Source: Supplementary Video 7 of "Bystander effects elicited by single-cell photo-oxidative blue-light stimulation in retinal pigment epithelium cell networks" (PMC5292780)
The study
The authors grow ARPE-19 cells (an immortalised human retinal pigment epithelium line) as connected monolayers, stimulate one cell with a blue laser spot, and image reactive oxygen species (ROS), calcium and mitochondrial membrane potential in that cell and those around it, with or without gap junction blockers.

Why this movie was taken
It is one of the ROS recordings, apparently the one without gap junction blocker. Green is CellROX Green, which reports hydroxyl radicals and superoxide and binds DNA once oxidised. Magenta is a mitochondrial dye, probably TMRM (retained according to membrane potential), but the paper does not name it for this movie. The asterisk marks the stimulated cell. The standard stimulus is a 488 nm, 0.32 µm spot on the mitochondrial network, 20 ms flashes at 1 Hz, 10% laser power. Spinning disk confocal, 60x lens; a printed label reads 10 minutes near the end. Frame interval not stated; scale bar not readable.

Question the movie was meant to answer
Does the ROS dye signal change after one cell is stimulated, and if so when, where within cells, and in which cells?

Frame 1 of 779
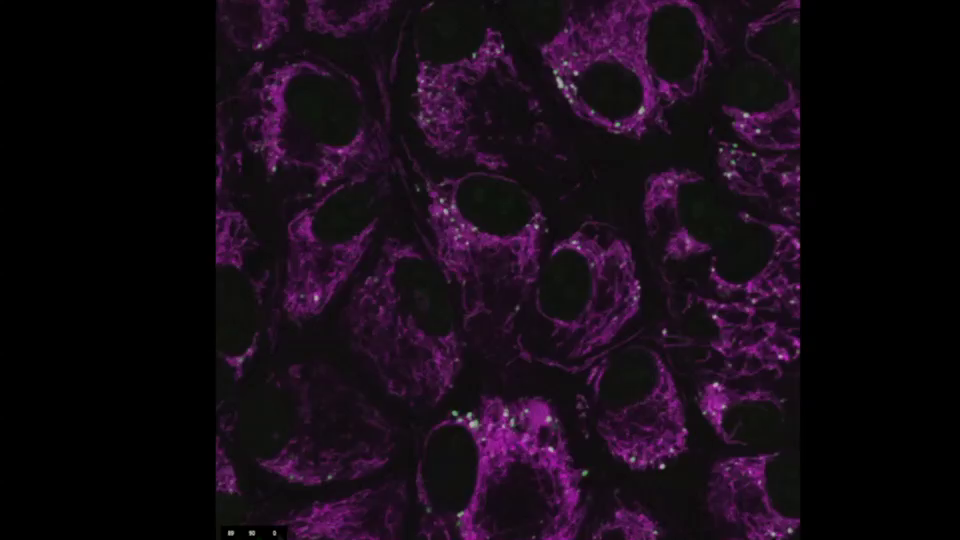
These retinal pigment epithelium cells form a connected sheet, and the mitochondria of each cell supply most of its energy and some of its superoxide, which leaks from the respiratory chain. In other work, antioxidant enzymes keep that leak low, and gap junctions let neighbours share ions and small molecules. Flavins and other mitochondrial chromophores absorb blue light and can pass electrons to oxygen, so a spot on one cell's network should raise ROS there first. The experiment asks whether the neighbours respond too.

The sheet now appears to be at rest. Long, branched mitochondrial threads wrap the nuclei and reach into the cytoplasm; if the dye is TMRM, they are polarised, and their intact shape argues against acute damage. Cells differ in mitochondrial signal, which could reflect potential, mitochondrial mass, dye loading or focal height.

Oxidised CellROX is scarce: nuclei, where the oxidised dye would bind DNA, are barely above background. The exception is small bright puncta clustered among the perinuclear mitochondria in many cells. These are probably lysosomes or lipofuscin-like granules, holding dye or autofluorescing, though local oxidation at mitochondria is possible. No asterisk is shown yet, and no cell stands out as stimulated, so the dark nuclei serve as the baseline.

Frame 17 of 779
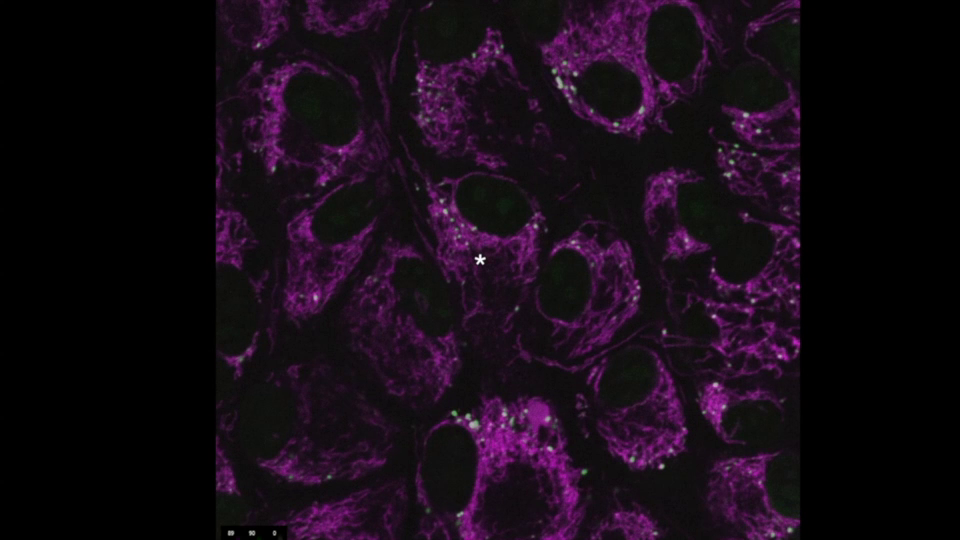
The stimulated cell is now identified: the asterisk falls on the central cell, on the thinning edge of the mitochondrial network beside its nucleus. Light there would be absorbed mainly by flavins and other respiratory-chain chromophores, so superoxide should rise first in those mitochondria. The asterisk marks the target, but it does not show whether flashes have already begun.

No response of the target can be separated from rest yet. It keeps its threads, with no local loss of dye, swelling or fragmentation, which argues against gross damage or depolarisation at the spot. Its nucleus looks very slightly brighter, but image sharpness changes across the field too, so I would not read this as ROS. One cell far from the target may differ: mitochondrial dye faintly hazes its nucleus for a few frames while nuclear CellROX steps up slightly and stays up. If real, this is probably a spontaneous or imaging-driven flicker, since the target and its neighbours are quiet. The perinuclear puncta persist in targeted and untargeted cells alike, so they predate any visible response.

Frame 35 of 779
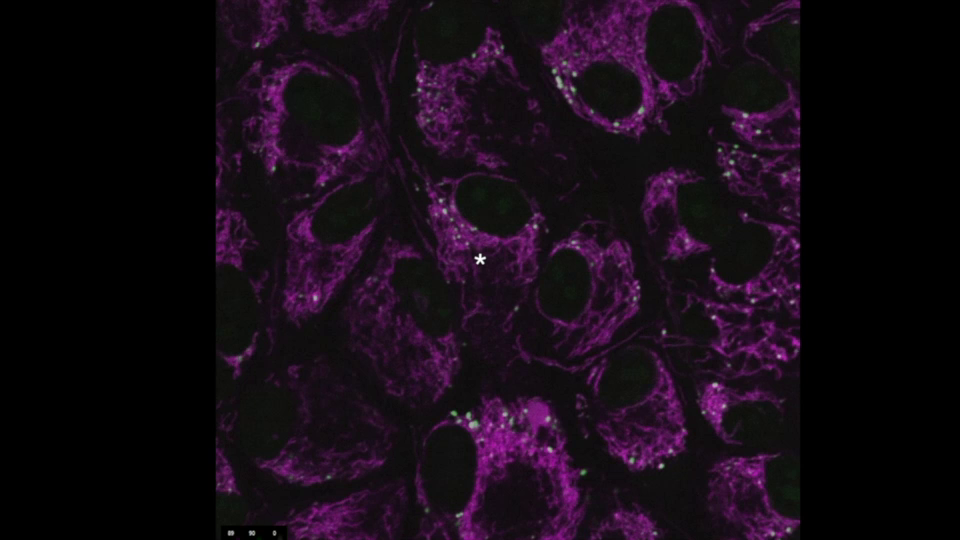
The sheet stays at its resting redox level: oxidised CellROX does not build up in the stimulated cell or its neighbours. Because the oxidised dye stays fluorescent and is held on DNA, sustained ROS production should make a nucleus brighten progressively. Instead, the stimulated cell's nucleus stays close to background and, like the others, only flickers. The faint brightening noted at frame 17 has not grown, which supports not reading it as a response. Either the flashes have not begun, or antioxidant enzymes are still clearing whatever superoxide the mitochondria make before enough dye is oxidised to show; these frames cannot tell which.

The mitochondria keep their branched threads and their dye, including next to the target, so there is no sign of fragmentation or lasting depolarisation. The perinuclear puncta only shift slightly among them, as lysosome-like granules would, with no new cluster forming at the target.

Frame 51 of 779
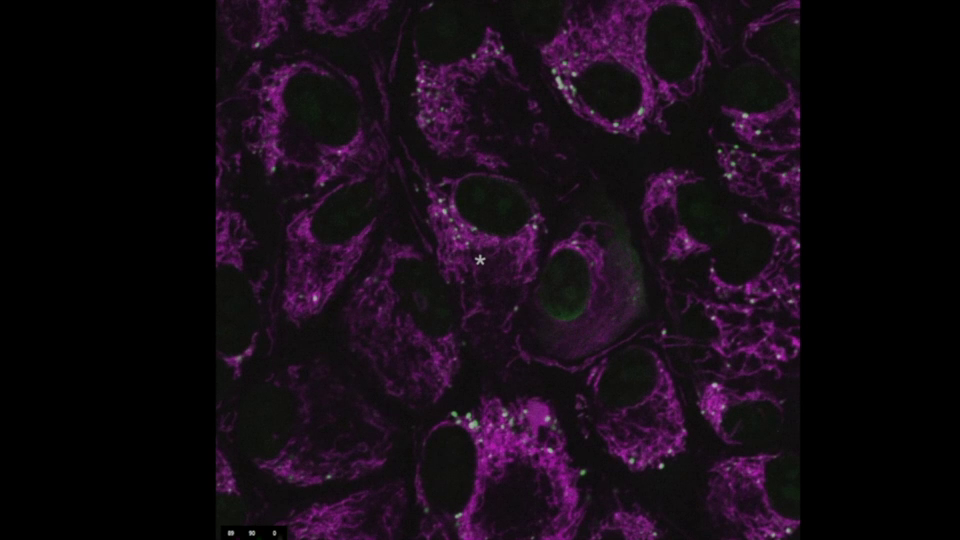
The cell bordering the asterisk-marked cell abruptly loses mitochondrial dye retention while its oxidised CellROX signal rises. After a quiet stretch, its threads blur within a few frames and dye fills the cytosol, then fades; some perinuclear threads persist longest. Release into the cytosol argues against simple bleaching, and sharp neighbours rule out defocus. If the dye is TMRM, these mitochondria are probably depolarising, perhaps through permeability transition.

CellROX appears first as a haze along the cell's outer edge and a crescent at one side of its nucleus, then spreads weakly through the nucleus. This suggests oxidised dye made or released in the cytoplasm is entering and binding DNA, so some of the rise may be redistribution rather than new ROS. Several puncta at the outer edge also fade, possibly reflecting granule leakage.

The asterisk-marked cell keeps its threads and dark nucleus, so my earlier assignment of the target is now doubtful: the responder may be the cell actually hit, with the asterisk placed beside it. Otherwise, a neighbour responded first. No spread beyond it is visible.

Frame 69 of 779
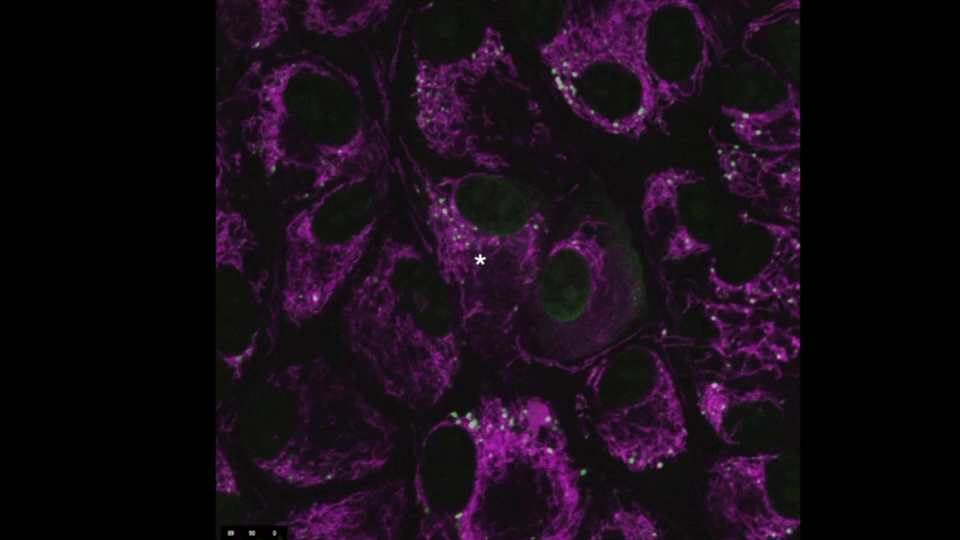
The asterisk-marked cell now responds too, about ten seconds after its neighbour by the movie's minute labels, and in a similar pattern. Oxidised CellROX starts to rise in its nucleus just after frame 51 and climbs steadily, a faint haze appears beside the nucleus, and mitochondrial threads on the side facing the first responder blur into diffuse cytosolic dye. Threads on the far side stay sharp, so if the dye is TMRM, depolarisation is probably partial and regional.

In the first responder, the cytosolic CellROX haze holds and the released mitochondrial dye declines only slightly, while the nucleus fills further and more evenly. A steady haze beside a filling nucleus suggests oxidised dye is still being supplied as it binds DNA. Since CellROX rises as mitochondria lose dye in both cells, part of the nuclear gain may be mitochondrial release rather than new ROS.

The marked cell is therefore no longer a non-responder, but the order remains puzzling: a signal may have passed from the neighbour, or the marked target may simply have crossed its threshold later. Other bordering cells show no comparable change, so spread is not yet general.

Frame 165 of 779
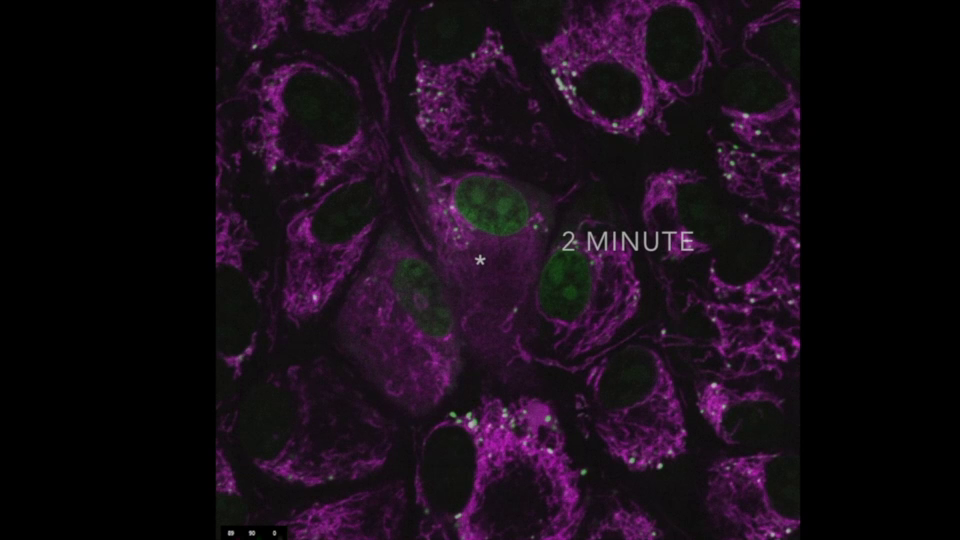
The response is spreading across the sheet, and its mitochondrial part is reversible. Just over a minute after it fired, the first responder's threads quickly regain dye from the cytosol. If this is TMRM, their potential has returned, which fits transient depolarisation (perhaps brief permeability transition) rather than cell death. Its nucleus keeps brightening through the recovery, especially in the nucleoli, while its cytosolic CellROX haze disappears. That fits oxidised dye already made moving onto DNA, so nuclear signal does not report current ROS.

The asterisk-marked cell's nucleus brightens steadily while more of its threads dissolve into cytosolic dye. The neighbour on its other side then follows: its nucleus brightens, its network blurs and a faint CellROX haze fills its cytoplasm. Three adjoining cells responding in turn suggests a passed signal, possibly through gap junctions, although differing light thresholds remain possible. Other neighbours stay quiet.

Puncta at the first responder's outer edge have reappeared, so my suggestion of granule leakage needs correcting: any dye loss there was probably reversible.

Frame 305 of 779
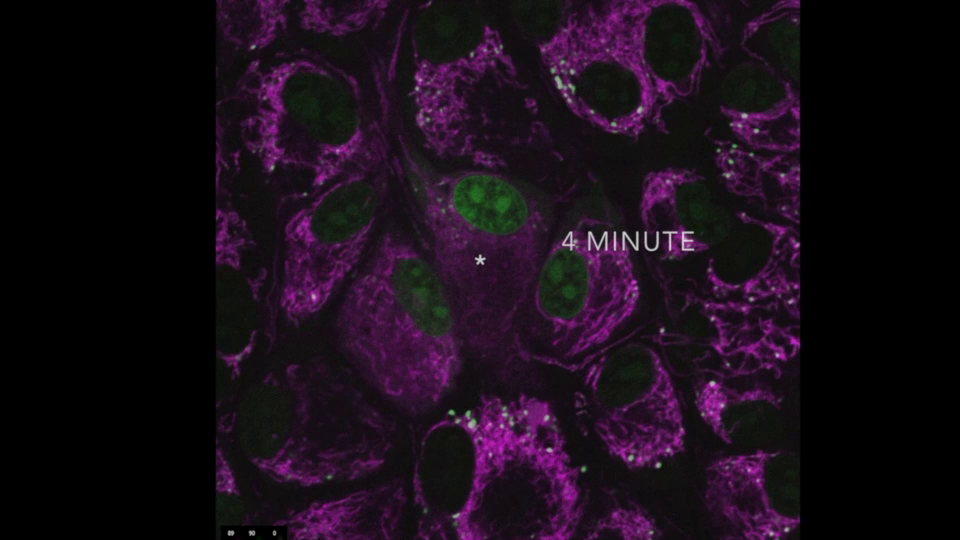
The three responding cells now diverge, so the response is no longer a shared pulse. The asterisk-marked cell is most affected: oxidised CellROX builds in its nucleus and nucleoli until about the 3-minute label, then levels off, while its last threads fade into a diffuse cytosolic signal and nearby puncta dim. If the dye is TMRM, depolarisation has advanced for more than three minutes and is nearly complete, which fits its being the directly lit cell despite its late start.

The first responder keeps sharp threads and its nuclear CellROX holds a plateau, as expected if oxidation has slowed and bound dye stays on DNA. The third cell's released dye leaves its nucleus and cytosol within about fifteen seconds soon after the 2-minute label, and some threads sharpen. This is probably a partial repolarisation, since a diffuse haze remains. Its nucleoli brighten meanwhile.

No fourth cell loses its threads. The elongated cell beside the third responder nevertheless brightens its nucleus by about half, and several other nuclei, some distant, brighten more faintly. Slow oxidation from imaging light could explain that as well as spreading ROS.

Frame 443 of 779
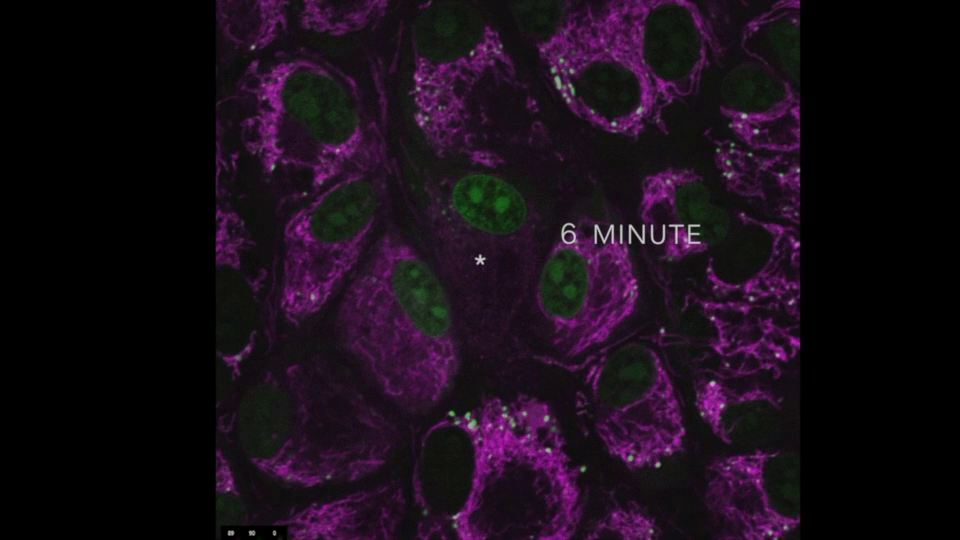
The asterisk-marked cell fails to recover: roughly half of the mitochondrial dye left in its cytosol drains away, and no threads return. If this is TMRM, sustained depolarisation leaves little to hold the dye, so it probably crosses the plasma membrane and leaves. Its nucleus dims by about a fifth while its nucleoli stay brighter, so oxidised CellROX is now lost faster than it accumulates. The nucleus keeps its size and shape, with no sign yet of condensation or death.

The other two responders are steadier. The first keeps its sharp network; the third holds a mixture of threads and cytosolic haze without further recovery, while its nuclear CellROX still creeps up.

Two cells farther out join in different ways. In a large cell beyond the adjoining ring, the nucleus brightens and diffuse mitochondrial dye appears, although most threads persist. In a cell beyond the elongated one, dye floods the cytosol and nucleus for several seconds and is taken back, a brief whole-cell flicker. Illumination of TMRM-loaded muscle cells alone causes reversible flickers (PMC4244163), so neither event by itself proves a passed signal. Several other nuclei brighten without clear thread loss, while some stay dark, so cells differ in exposure to a signal, antioxidant capacity or dye loading.

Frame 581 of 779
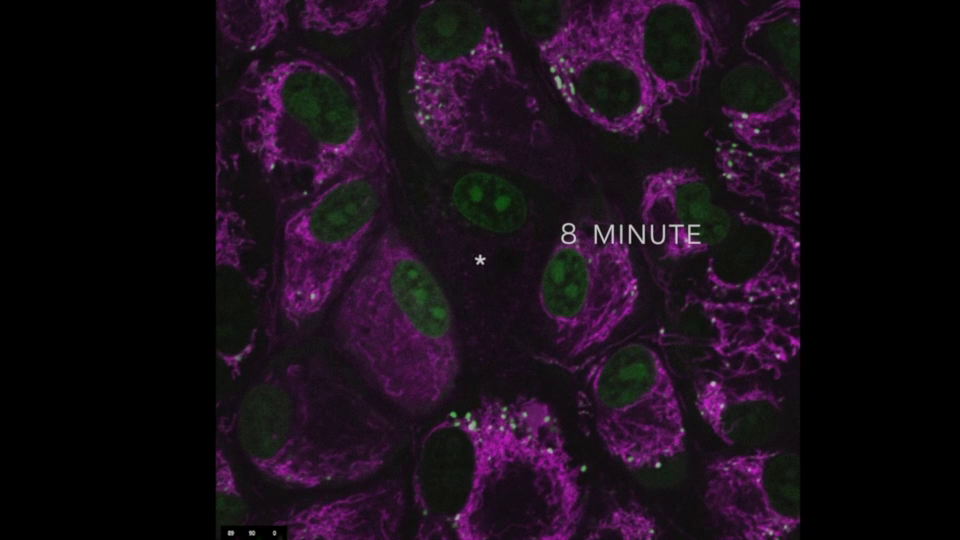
A fourth cell now goes through the whole cycle, so new cells are still responding several minutes after the first cell fired. This cell borders the first responder. By the 7-minute label its threads have dissolved into cytosolic dye and oxidised CellROX hazes its cytoplasm, including a mitochondria-poor end. By 8 minutes the threads are sharp again, while the haze thins and the nucleus and nucleolus brighten. If the dye is TMRM, this is a transient depolarisation lasting about a minute, again with oxidised dye apparently moving onto DNA. Its lateness fits a slow relay, but accumulated imaging light could also bring a cell to threshold, and brief dye flickers in the cell beyond the elongated one and in another far from any responder fit that alternative.

The cell on the far side of the marked nucleus may be next: its nucleus brightens, a CellROX haze lines one edge and some threads blur.

The third responder loses threads it had regained, so its recovery was unstable. The marked cell remains without mitochondrial threads, and its nucleus dims further around still-bright nucleoli without shrinking.

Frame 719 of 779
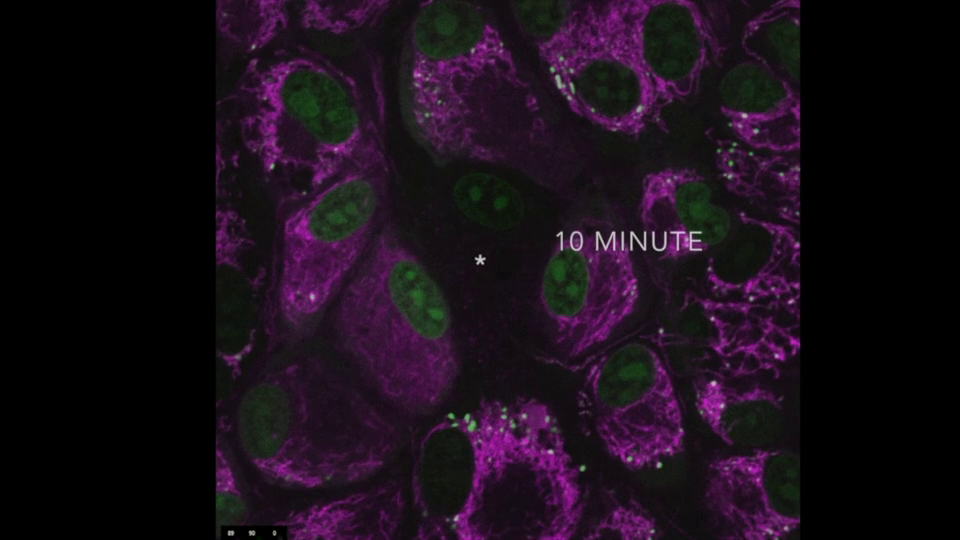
The response is still recruiting cells, while the asterisk-marked cell loses the record of its own oxidation. The cell on the far side of the marked nucleus is now a fifth responder, as suspected: between the 8- and 10-minute labels its CellROX haze strengthens along one edge, many puncta beside it dim, and mitochondrial dye spreads diffusely through the end nearest the marked cell. Threads persist elsewhere, so if the dye is TMRM, depolarisation is regional so far. The elongated cell beside the third responder is a sixth: its cytosol fills gradually with diffuse dye, CellROX hazes its tip, and its nucleus nears the third responder's brightness.

The marked nucleus fades to faint nucleoli and a rim without obvious shrinkage. Neighbouring nuclei brighten under the same imaging, so bleaching by imaging alone is unlikely; escape of dye or local bleaching could explain it, and the dimming does not show that ROS production stopped.

The first and fourth responders keep mostly sharp threads, although the fourth blurs again for a few seconds, and the cell beyond the elongated one flickers twice more, its nuclear CellROX stepping up with the larger flicker. The third stays diffuse. One neighbour bordering the marked cell still has a dark nucleus and intact mitochondria, so contact alone does not predict a response; coupling or antioxidant capacity probably differs.

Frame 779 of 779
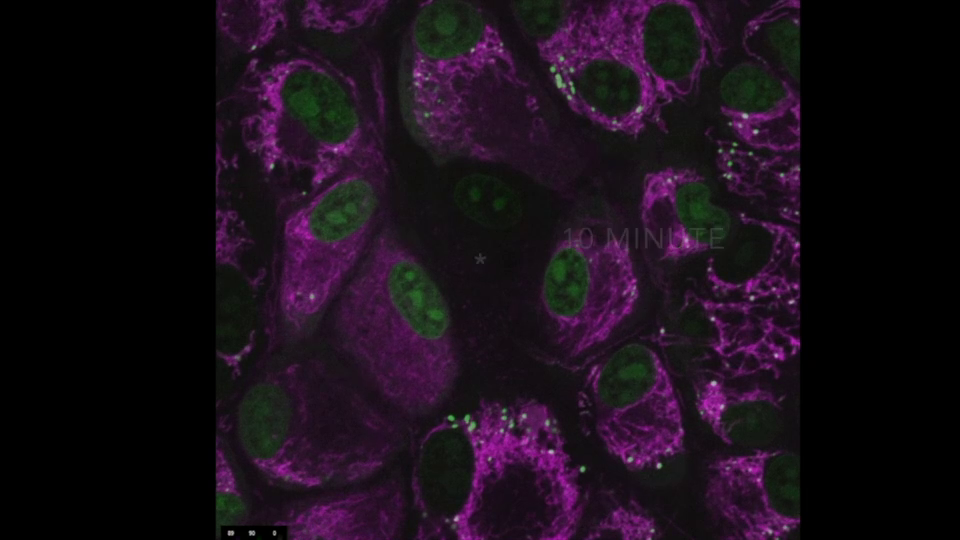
The response is still creeping outward as the recording ends. A cell beyond the third responder, below its large neighbour, keeps some threads, but diffuse dye fills more of its cytosol. If the dye is TMRM, it is probably starting to depolarise; its nucleus is not clearly in view, so matching oxidation cannot be judged. More of the fifth responder's network blurs as its CellROX haze strengthens, and the elongated cell's threads soften further while its nucleus brightens to match the third responder's. The large neighbour's nucleus brightens a little without further thread loss.

A cell far from the marked one shows a different, pulsed response: mitochondrial dye hazes its nucleus for about ten seconds and is taken back, and nuclear CellROX steps up by nearly a fifth and stays there. Because no responder visibly leads to it, imaging-driven flickering is as plausible here as a relay.

The outcomes otherwise hold: the first and fourth responders keep their networks, the third stays diffuse, and the marked cell shows no recovery as its nuclear rim fades further around faint nucleoli. The bordering cell with the dark nucleus still resists.

Stepwise recruitment of the cells around the target, with recovery in some, probably reflects relay limited by each cell's coupling and antioxidant reserve. However, imaging light could contribute, and only the gap junction blocker comparison could test the route.

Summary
ARPE-19 cells form a sheet whose mitochondria can make superoxide, which antioxidant enzymes normally restrain. Until frame 41 the central cells kept threadlike mitochondria and dark nuclei. Within the first minute, a neighbour of the asterisk-marked cell then released mitochondrial dye into its cytosol as oxidised CellROX rose. The marked cell began about ten seconds later, and a third cell joined before 2 minutes. If the dye is TMRM, these are mitochondrial depolarisations.

The first responder regained its threads in just over a minute, and the third recovered only partly, then lost ground. The marked cell dissolved its network by region, slowly lost the released dye and never recovered. A fourth cell dissolved and rebuilt its network within about a minute near the 7-minute label, and further cells, including the elongated one beside the third responder, were still responding at 10 minutes. Some cells farther away instead released and recaptured dye in flickers of seconds. The first responder's cytosol also grew hazier late on, perhaps a second, partial release. The sequence around the target probably reflects a relayed signal limited by each cell's coupling and antioxidant reserve; the flickers may not.

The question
Yes, the CellROX signal changes, but the movie answers the question only partly. It rises in a neighbour from about frame 43, in the marked cell from about frame 55 and in a third cell from about frame 90, then in further cells up to frame 779. In several cells it appears first as a cytoplasmic haze, then concentrates in nuclei and especially nucleoli. By the end, the third responder and the elongated cell have the brightest nuclei, while the marked nucleus, brightest near frame 275, has almost returned to its starting level. One bordering cell stays largely dark.

Cause is less clear. The flash onset is not shown, and the neighbour precedes the marked cell; in the study's next recording (Supplementary Video 8) the cell under the asterisk responds first. Distant nuclei also brighten slowly, and in other work illuminating TMRM-loaded cells is enough to cause reversible depolarisation flickers (PMC4244163), so imaging light may contribute. Dye redistribution after depolarisation could mimic new ROS. This movie alone cannot establish gap junction transmission.

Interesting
First, the marked cell loses mitochondrial dye and later most nuclear CellROX (from about frame 280), while its neighbours keep theirs. The stimulated cell in Supplementary Video 8 loses both signals too, which supports this cell being the one lit. Neighbouring nuclei brighten under the same imaging, so bleaching by imaging light alone is unlikely; the cell may be failing to repolarise and becoming leaky, or the flashes may bleach it locally. A membrane-impermeant dye, ATP reporter and unflashed control would separate these.

Second, neighbours can recover: the first and fourth responders rebuild networks in about a minute, and other cells flicker for seconds, sometimes with a lasting step in nuclear CellROX. This suggests reversible depolarisation, possibly permeability transition. I am fairly confident of recovery, not mechanism; cyclosporin A, simultaneous calcium imaging and an unstimulated field would test it.

Third, the resistant cell bordering the marked cell has strong mitochondrial dye and large bright puncta, and keeps its threads throughout. Weak coupling or high antioxidant capacity could protect it; any link to the puncta is a guess from one cell. Photobleaching recovery of a gap-junction-permeant dye, glutathione measurements and lysosome or lipofuscin labelling across many cells could test these explanations.

